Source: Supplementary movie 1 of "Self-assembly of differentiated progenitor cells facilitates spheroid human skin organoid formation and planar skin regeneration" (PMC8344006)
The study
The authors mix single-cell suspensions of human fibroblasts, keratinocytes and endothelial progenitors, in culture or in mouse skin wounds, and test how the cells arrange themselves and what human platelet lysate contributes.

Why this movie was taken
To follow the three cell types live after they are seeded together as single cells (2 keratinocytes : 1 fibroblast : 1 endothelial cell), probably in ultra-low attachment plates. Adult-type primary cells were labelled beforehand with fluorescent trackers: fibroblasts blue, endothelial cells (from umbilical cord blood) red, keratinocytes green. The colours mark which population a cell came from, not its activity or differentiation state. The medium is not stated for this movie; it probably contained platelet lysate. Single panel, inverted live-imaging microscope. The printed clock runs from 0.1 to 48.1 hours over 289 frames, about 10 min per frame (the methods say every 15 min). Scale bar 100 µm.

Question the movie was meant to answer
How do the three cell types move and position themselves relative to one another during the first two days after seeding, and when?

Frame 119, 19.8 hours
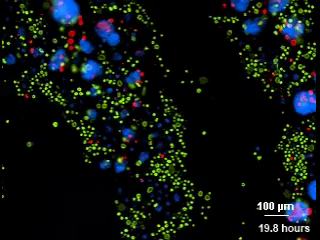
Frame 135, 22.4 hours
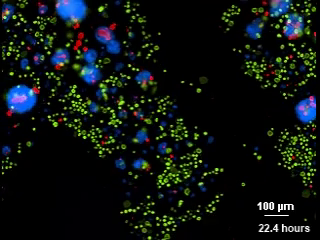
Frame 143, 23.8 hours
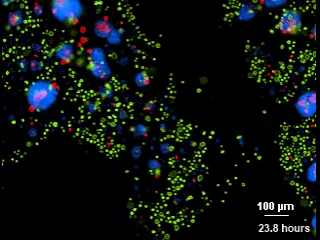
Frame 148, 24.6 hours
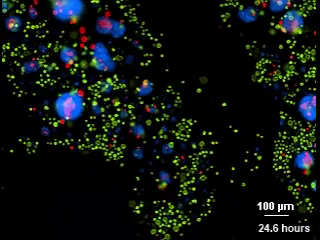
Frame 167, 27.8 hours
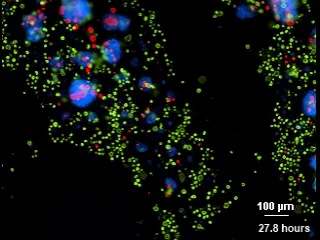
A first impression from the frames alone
The internal endothelial streak roughly lines up with two endothelial cells at opposite poles, as a cord crossing the spheroid would. Frames show: at 20.6-23.8 h a narrow endothelial bar lies across the mass and two endothelial cells sit on nearly opposite edges, roughly at the ends of the bar's axis. As the mass turns, bar and edge cells turn together, and by about 26 h one end of the bar reaches toward an edge cell. The notes use this only as evidence of rigid rotation. Inference: the edge cells may be the exposed ends of one elongated endothelial strand, which would be an early cord inside the spheroid even though no network appears outside. The bar later thickens and becomes compact, so any cord may be transient and collapse into a cluster. One body with two edge cells could be coincidence.

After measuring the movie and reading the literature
Endothelial streak and edge cells: no cord shown
In one ball of fibroblasts, a red endothelial streak points only loosely at two endothelial cells on the rim, no more closely than chance would give, and one end of it later merges in the image with one of them, so it looks like a cluster and not a vessel-like cord crossing the ball.

What would settle this, depth-resolved imaging with endothelial and lumen markers, cannot be done on the movie. What follows concerns one fibroblast ball.

Near 20 h the ball, about 110 µm wide, drifts into view with a narrow endothelial body inside and one endothelial body on each of two roughly opposite edges. The first reader asked whether these are one strand crossing the ball. The objects are real: the bar measures about 60 x 25 µm and the edge bodies are on average 164° apart.

The lining-up is weak. The bar lies 27° from the line between the edge cells in frames 126-143; as the ball tumbles the discrepancy passes zero and settles 22-35° on the other side. Because the upper-right cell is lost for a frame, I repeated this with the lower-left cell alone: negative in 13 of 13 frames before, positive in 20 of 20 after, at three thresholds. A straight cord ending in these cells would look straight from every direction, so it is excluded. About one in five arbitrary rotations aligns as well. In 10 other tracked masses edge cells lie on average 52° from the core axis, and only one is as close.

A curved strand could escape that argument, so I measured the best connecting path of any shape. To the upper-right cell there is no sustained bridge through frame 165; one frame (145) is borderline and weak paths appear later, when that cell's identity is uncertain. To the lower-left cell there is a faint arm from about frame 139, one stronger frame (144), and lasting continuity from 153-154, about 25.5 h. So "one end reaches an edge cell by about 26 h" is right, for 1 of 2 cells. Seen: the cell moves inward and merges in the image. Not tested: whether it touches, or merely overlaps in projection.

The sudden thickening (74 to 120 px in 30 min) happens as the ball moves and turns, with static cells little changed. I infer that an irregular cluster turned its broad side to the lens. It is not a collapsing cord, since the bar lengthens as it widens.

The paper reports stromal-vascular cores with CD31 clusters, and its Fig. 2M at 25 h appears to show this ball, without comment. The nearest opened time-lapse saw endothelial foci join into clusters with MSCs but no organisation with dermal fibroblasts (PMC6315484); other dermal-fibroblast constructs form cords within three days (PMC6327854). A cord would be a known kind of event and is not shown here. The two other movies are unrelated.

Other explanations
1. One curved strand from A through the bar to B: about 8%. For: a curved strand may change angle on tumbling; faint arm to B; weak later paths to A. Against: no sustained bridge to A through frame 165.
2. A one-sided short strand (bar plus arm to B), A unrelated: about 14%. For: path to B above about 90% of random limb points from frame 139 in most frames, 0.42 at frame 144, continuous from 153. Against: strength mostly 0.08-0.22 before merger; a rounded cell being absorbed, or overlap in projection, looks the same.
3. A straight cord that later collapses: under 2%. Against: sign reversal, dark gaps, and the bar lengthens (15 to 21 px) as it widens.
4. Colour artefact: under 3%. Unmixing removes the keratinocytes' red content and the red bodies move with the mass. Widefield blur does limit all continuity claims.

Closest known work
Nearest: PMC6315484 (passages opened). 20-min time-lapse of labelled stromal-endothelial spheroids; endothelial foci within 4 h extend into interconnected clusters with MSCs. Same: live endothelial clustering inside stromal masses. Differs: 50:50 mix with no keratinocytes, and with dermal fibroblasts no endothelial organisation was seen, so clusters in a fibroblast mass here differ from that negative result, while the absence of a cord agrees with it.
PMC6327854 (passages opened): scaffold-free dermal fibroblast-endothelial constructs; dispersed endothelial cells coalesce into cords over 3 days. A cord here would not be new in kind. Differs: adipose microvascular endothelium, agarose mould, no keratinocytes.
PMC8344006 (opened): source; clusters in the core, no cord or alignment claim.
PMC4293139: unavailable. PMC6732425: not opened (search hit), tubes elongating from a plated spheroid.
Left as new: nothing established; only the possible merger of one surface cell with the cluster, seen once.

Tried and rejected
Frames as independent evidence: rejected, one autocorrelated object. Straight-line gap alone: could miss curved links, so a best-path measure with random limb points was added. Chord through A across the tumble: A is missing in frame 144, so the reversal was retested with B alone and three thresholds. First pooled comparison of masses (46°, 60 pairings, index included, masses repeated): replaced by 10 linked tracks without the index mass; automatic splitting of touching masses remains rough and tracks may be fragments of one mass. Core red total as recruitment: it rises 72 to 135 (frames 143-171), but part comes during the tumble while both edge cells are outside and neighbouring red drifts too, so it cannot count cells. Rigid-body factorisation: not run, too few points. Whether other masses absorb rim cells was not counted.

